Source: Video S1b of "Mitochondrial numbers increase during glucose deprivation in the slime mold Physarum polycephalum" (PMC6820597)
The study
The authors compare the mitochondria of plasmodia grown with glucose and of migrating plasmodia grown on agar without glucose, mainly by counting and measuring on electron microscope sections. They also image living microplasmodia, the small units that form in shaken liquid culture.

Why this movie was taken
It is the live-imaging part of the study, not the glucose comparison. It shows one living microplasmodium (strain WT33 × LU898) in a glass-bottomed dish at 24 °C, lit at 380 nm through a 40× objective. The signal is the cell's own fluorescence, emitted at around 460 nm; no added dye is mentioned. The authors attribute it to NADH, which occurs in both cytoplasm and mitochondria. Single greyscale panel, brighter meaning more fluorescence. The caption gives "frame rate = 10 s", presumably one frame every 10 s; 120 frames, no printed clock. Scale bar 25 µm. A companion video, S1a, shows the same microplasmodium in bright field.

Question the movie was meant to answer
How is autofluorescence distributed inside a living microplasmodium, and does that distribution change over time?

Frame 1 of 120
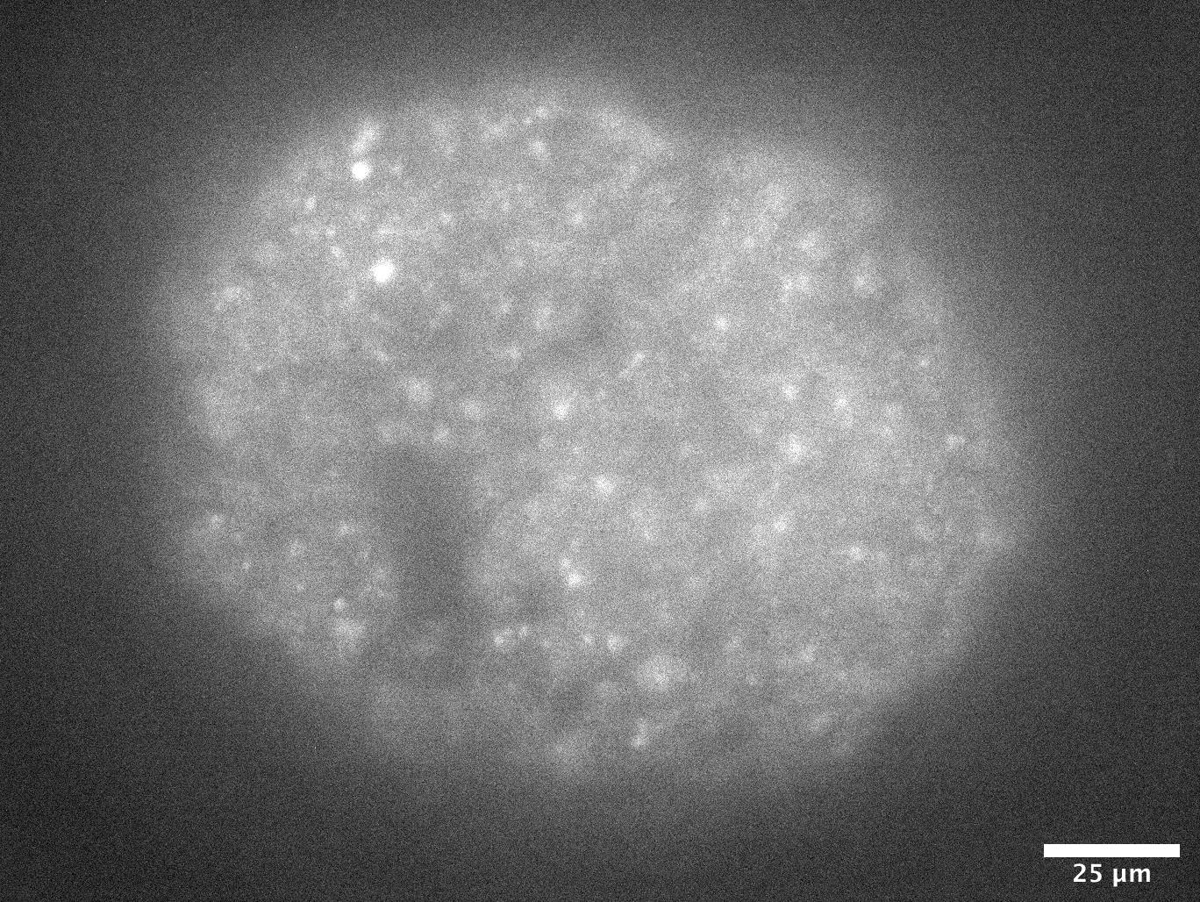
A microplasmodium is a single giant cell, here about 150 µm across, in which many nuclei and mitochondria share one cytoplasm. In Physarum generally, an actomyosin cortex contracts rhythmically, with a period of roughly one to two minutes, and squeezes the fluid endoplasm back and forth, carrying organelles with it. NADH fluoresces under near-UV light while NAD⁺ barely does, so the signal could report both where reduced cofactor lies and how the balance between fuel oxidation and respiration shifts. Frames every 10 s can sample both contraction and slower metabolic change, although flow and thickness changes would also alter brightness.

At the start, the cell is rounded and slightly lobed, with no advancing front. Diffuse fluorescence fills its cytoplasm, as expected if NADH is widespread, with many mitochondria too small or too blurred to separate. Dozens of brighter spots stand out, most 2–4 µm wide and two especially intense near one edge. These are probably mitochondrial clusters or, for the brightest, vacuoles or granules holding other fluorescent material; the signal alone cannot decide. A dim zone roughly 20 by 40 µm may be a large vacuole, a membrane infolding or simply thinner cytoplasm. One frame cannot show whether the endoplasm is streaming.

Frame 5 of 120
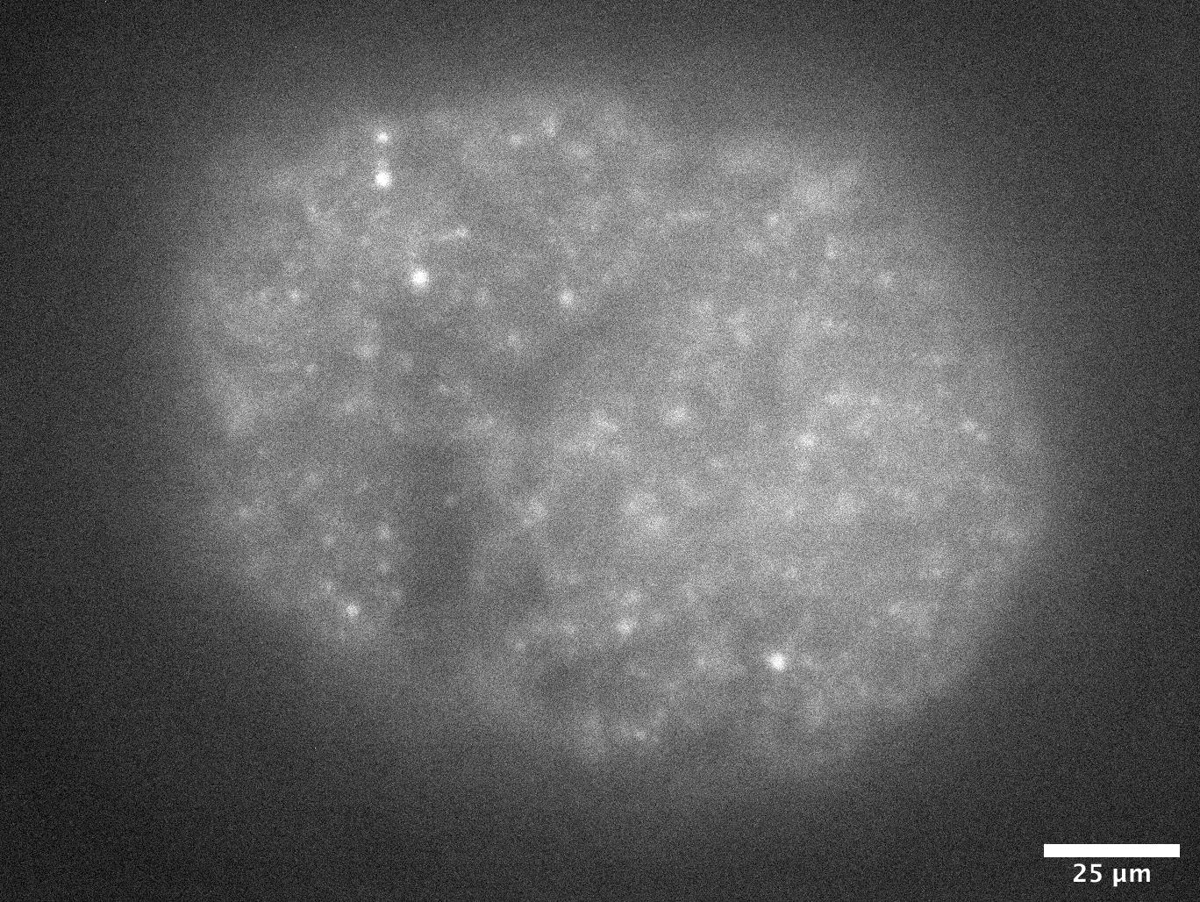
The endoplasm is moving while the cortex changes shape, consistent with the contraction-driven shuttle seen in other Physarum plasmodia, although 40 s is too short to establish a rhythm. The larger lobe swells outward by about 5 µm in the first 20 s. The smaller lobe's side and the cell's lower margin then draw in by roughly 3–7 µm while the larger lobe stays nearly full, as if cytoplasm is pressed into it. Near the larger lobe's lower margin, what is probably a single granule travels roughly 20 µm and sharpens, covering most of that distance in one 10 s step. Meanwhile the two intense spots in the other lobe shift only 4–7 µm, partly with the whole cell, so they probably sit in slower, gel-like ectoplasm. Most small spots cannot be followed from frame to frame because they move or leave focus.

A dim furrow now runs from the dim zone toward the notch between the lobes. In the companion bright-field movie the dim zone coincides with a smooth, sharply bounded compartment inside the cell, which favours a vacuole over thin cytoplasm. Fluorescence drops by about 12% in the last step and the surroundings drop at least as much, so lower illumination explains this better than NADH oxidation.

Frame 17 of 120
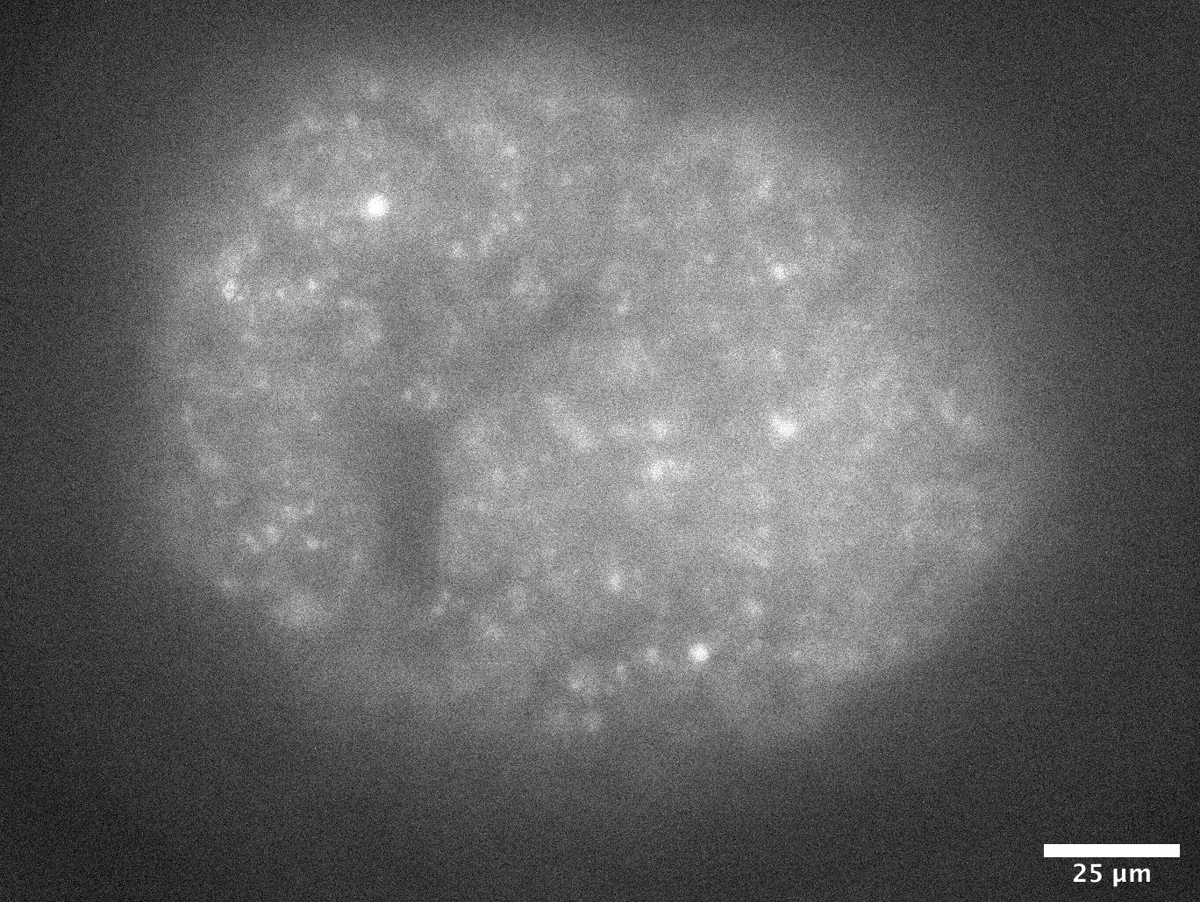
The cortex keeps reshaping the cell while some organelles stay in slowly moving cytoplasm and others slip in and out of the focal plane. Toward the end, the larger lobe's outer margin pulls in by roughly 6 µm over 20 s as the smaller lobe's opposite margin moves out by about 7 µm. This could be cytoplasm exchanged between lobes, although the whole cell also shifts a few micrometres, and 120 s is too short to establish a period.

The lower granule moves about 13 µm in the first 20 s. A bright spot that is probably the same granule then wanders within about 10 µm of that place, repeatedly blurring and sharpening, so it rocks back and forth instead of being carried away. In the smaller lobe, one of the two intense spots fades after about a minute, probably leaving focus. The other, or a granule that replaces it, shifts only about 12 µm in all, in steps of 5 µm or less. That still fits slow ectoplasm.

The dim zone persists as a straight-sided gap about 11 by 33 µm, favouring a stable vacuole or infolding over passing thin cytoplasm. Diffuse fluorescence shows no continued fall, so nothing here indicates sustained NADH oxidation.

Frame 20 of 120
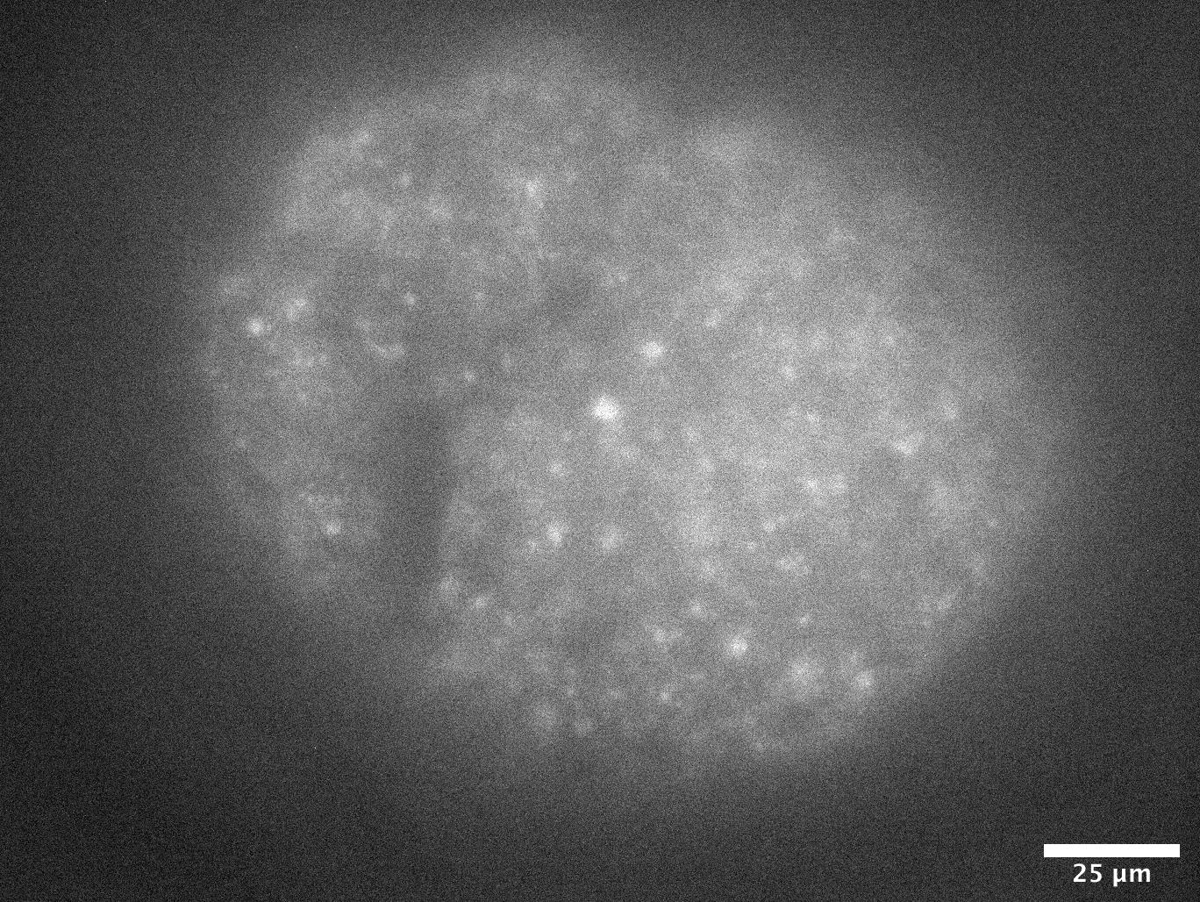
The endoplasmic shuttle appears to reverse. The smaller lobe's outer margin pushes out about 4 µm in the first 10 s, then draws in by roughly 13 µm, mostly in the final step, when the larger lobe's far margin advances about 10 µm. The dim gap between them stays within a micrometre or two sideways, so this is less likely to be whole-cell drift than I allowed earlier. Probably the actomyosin cortex squeezes the smaller lobe and drives cytoplasm into the larger one.

Two granules fit this: one in each lobe shifts about 5–6 µm toward the smaller lobe's side, then both turn back. The smaller lobe's bright granule then vanishes as a similar one appears in the larger lobe about 55 µm away; streaming or a focus change could explain that.

The smaller lobe dims more than the larger as it retracts, as thinning would predict, but the surroundings darken too, so NADH oxidation cannot be inferred.

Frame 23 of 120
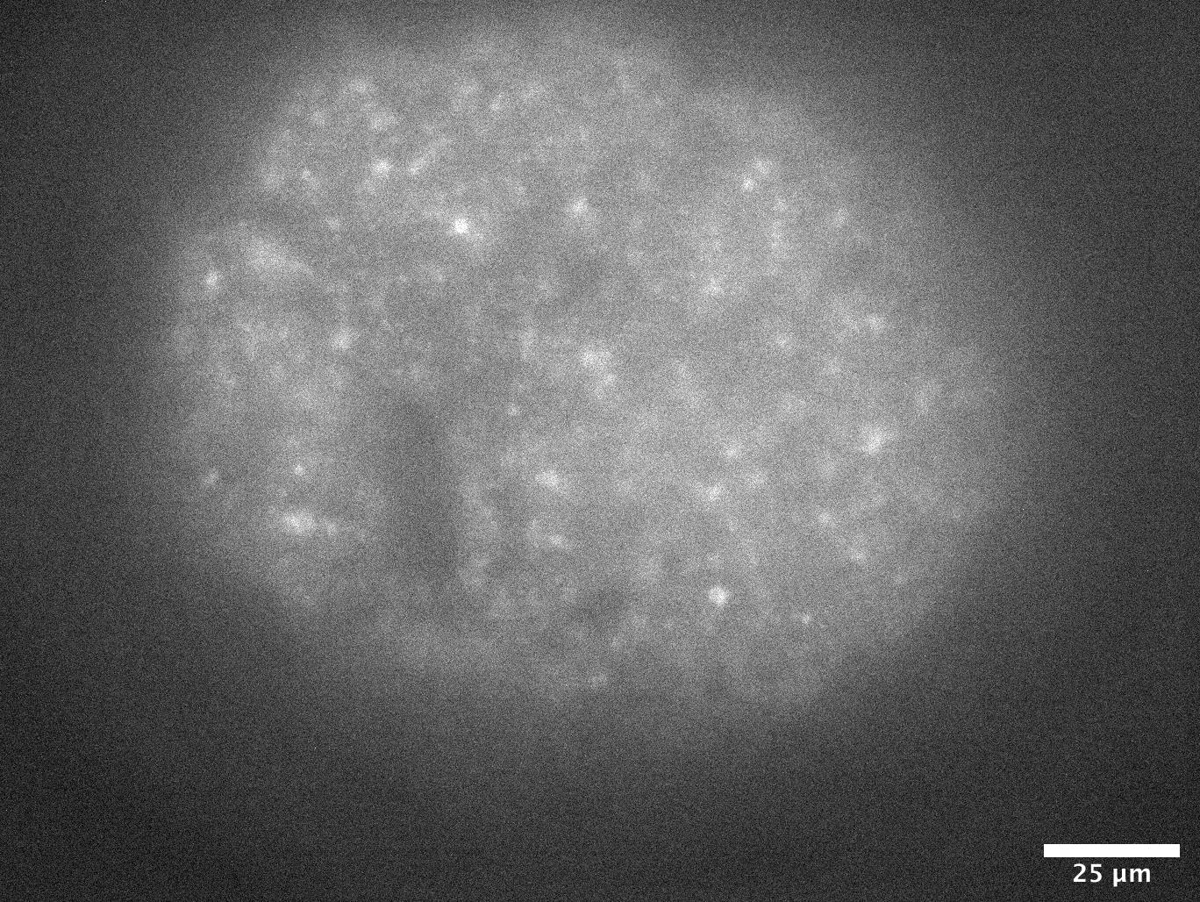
The shuttle reverses again, with the larger lobe now apparently squeezing endoplasm back into the smaller one. During the first 10 s the smaller lobe is still emptying: it stays dim and its upper margin sinks about 5 µm. Over the next 20 s its side pushes out by roughly 9 µm and its upper margin by about 15 µm, while the larger lobe's far and lower margins pull in by 7–8 µm. The dim gap barely moves sideways, although its wall tilts, as a flexible membrane might.

The bright central granule hardly moves at first. What is probably the same granule then travels about 30 µm in 10 s and slows to about 12 µm in the next, heading into the smaller lobe. The furrow toward the notch is clearest just before this, and if it is one granule, it crosses that line. The furrow would then be a narrow cleft or elongated vacuole with cytoplasm passing above, below or around it, not a wall between the lobes.

The smaller lobe brightens as it refills, so thickness explains this at least as well as rising NADH. It was last full about 50 s ago, a little quicker than the usual Physarum rhythm, but this needs repetition.

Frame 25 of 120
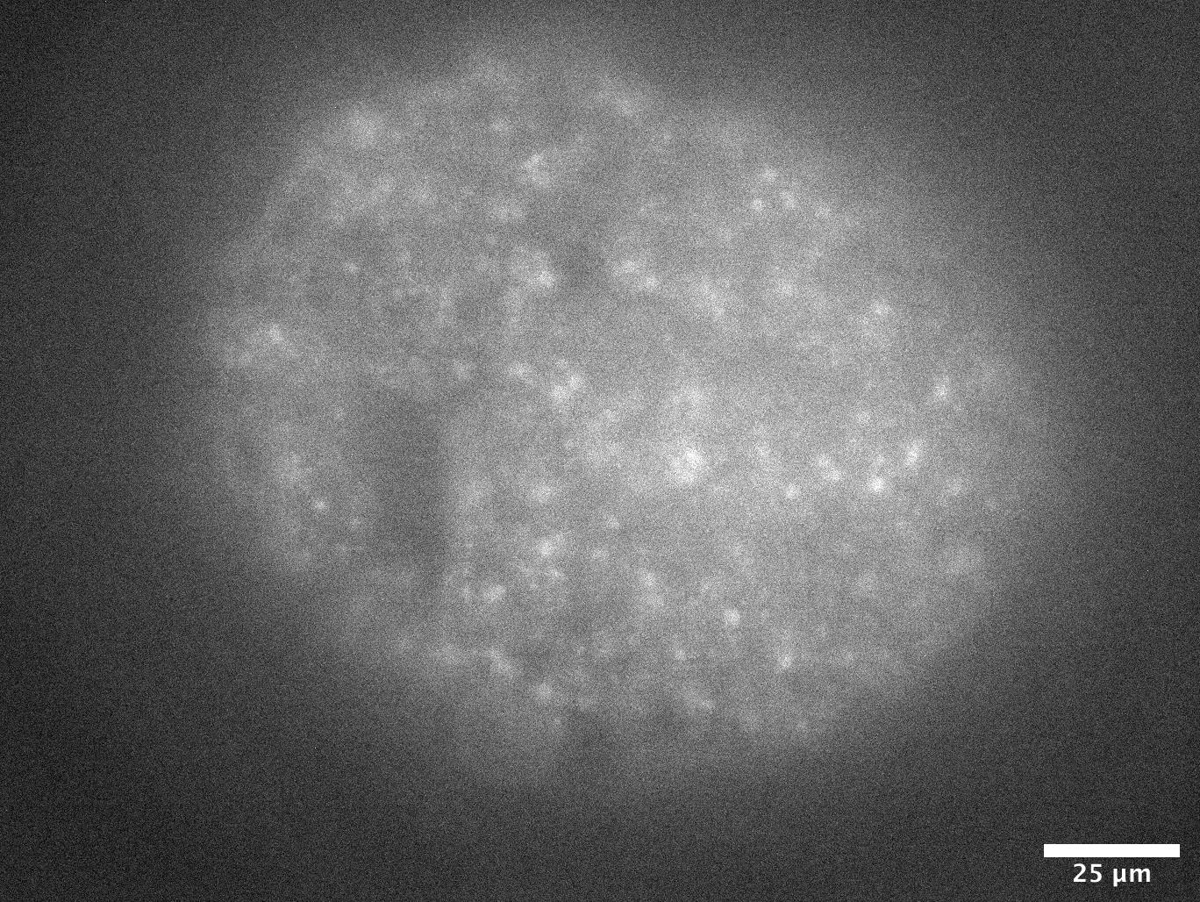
The shuttle reverses again: the smaller lobe now empties, probably squeezed by its actomyosin cortex, and endoplasm refills the larger lobe. Both changes start in the same 10 s, as the smaller lobe's side draws in about 3 µm and the larger lobe's lower outer margin moves out about 4 µm. The far margin hardly moves at first, then advances about 5 µm as the side retracts another 5 µm and the lower edge bulges by about 6 µm. Filling therefore seems to pass along the larger lobe's margin.

The smaller lobe's bright granule turns back about 5 µm, then vanishes. Several spots lie 50–60 µm away in the larger lobe, but none is as bright, so it may as well have left focus as been carried across. The furrow below the notch darkens again, as if it deepens whenever this lobe drains.

The smaller lobe dims while the larger brightens, favouring redistributed cytoplasm over a cell-wide NADH change or lamp drift. Its two fullest states are about 50 s apart, only one repeat, but near Physarum's usual period.

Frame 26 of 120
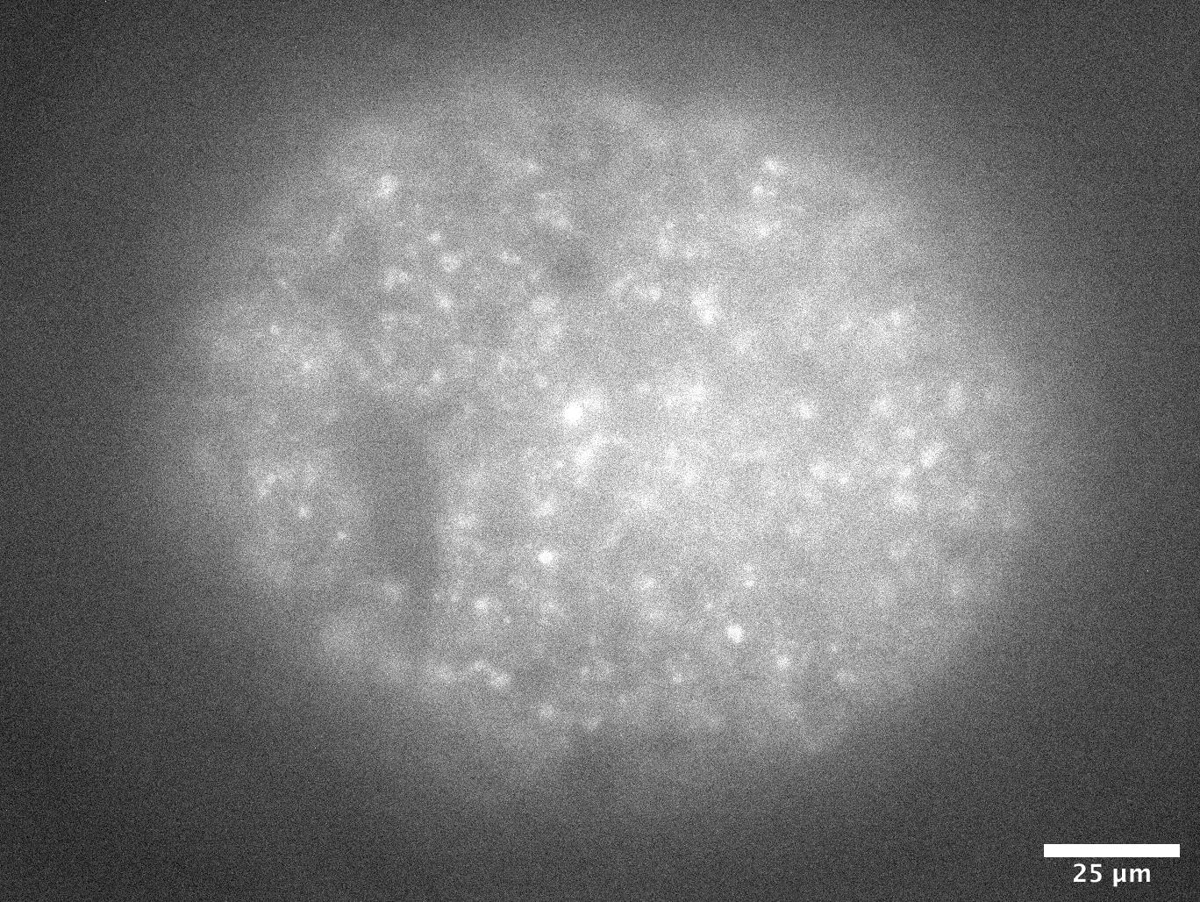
The endoplasmic shuttle is probably starting to turn back toward the smaller lobe, although its cortex does not act as one unit. Over this 10 s the lobe's side margin pushes out about 4–5 µm and the larger lobe's far margin draws in slightly. The smaller lobe's upper margin, however, sinks by a similar amount, so one stretch of cortex may still be contracting while another yields.

If the larger lobe's bright central granule is the one now nearer the gap, it has travelled about 23 µm toward the smaller lobe; a neighbouring granule coming into focus is an equally good explanation. Granules beside the gap shift only about 3 µm with its wall, and those in the lower larger lobe move little, so flow is local.

Both lobes and the gap brighten together by about a fifth, and the surrounding glow by at least as much, although the cell's outline area hardly changes. Redistribution does not predict that. A jump shared with the surroundings within one frame fits stronger illumination or longer exposure better than a rise in NADH, and granules do not stand out more from the cytoplasm, as better focus would predict.

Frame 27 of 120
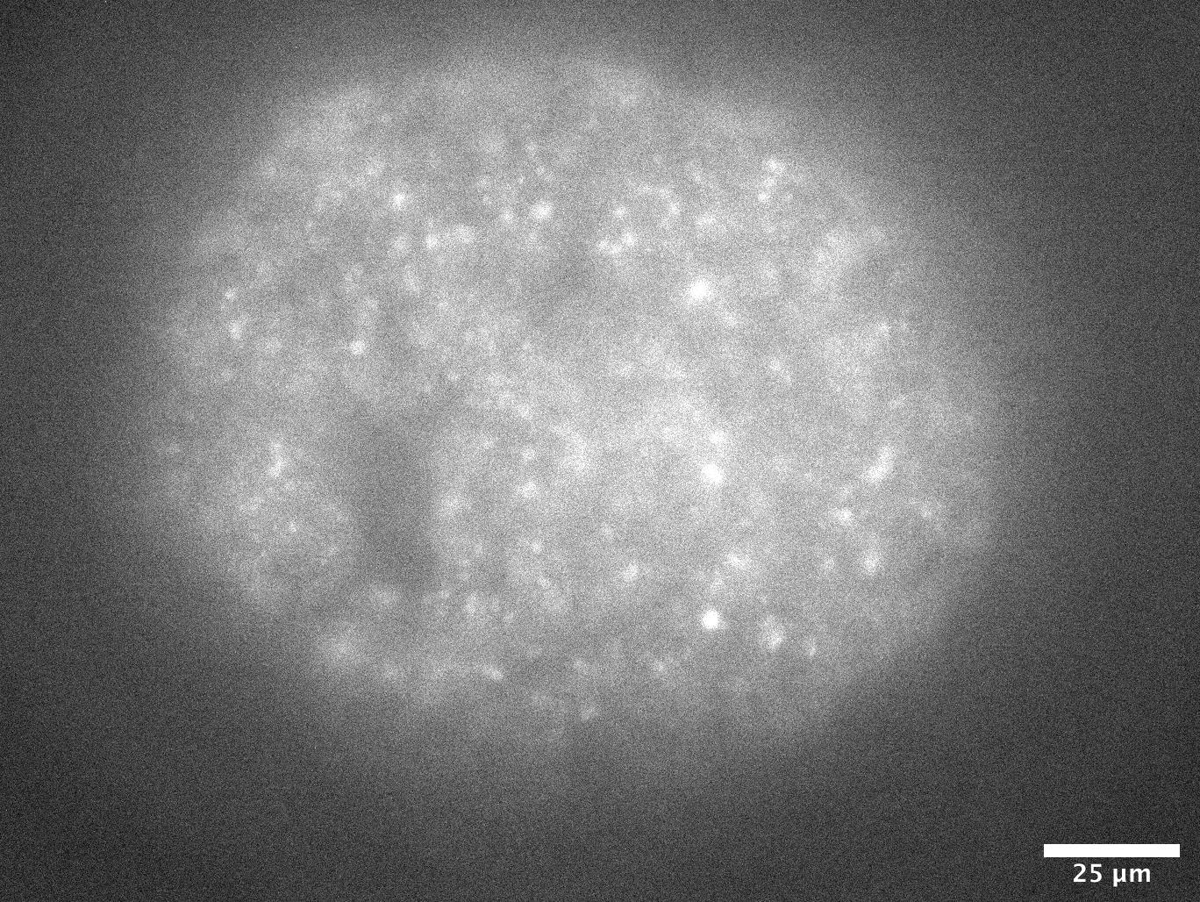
The shuttle is now clearly refilling the smaller lobe, probably because the larger lobe's actomyosin cortex contracts while the smaller lobe's relaxes. The smaller lobe's side margin pushes out by roughly 6 µm and its upper margin, which was still sinking 10 s ago, now rises by about 10 µm. That stretch of cortex therefore seems to have yielded late. The larger lobe's far and lower outer margins pull in by about 7 µm, and its peripheral granules shift 5–9 µm inward. A granule pair near the notch and the walls of the dim gap barely move, so this is not simply whole-cell drift.

The bright central granule disappears from beside the gap and a similar one appears about 38 µm away in the smaller lobe. Flow could carry it that far, but identity is unproven.

The smaller lobe brightens relative to the larger, as redistribution predicts. The whole cell holds almost exactly the level it reached in the previous jump; a step followed by a plateau again fits a change of illumination better than a growing NADH pool. The smaller lobe was last full about 40 s ago, so the rhythm remains approximate.

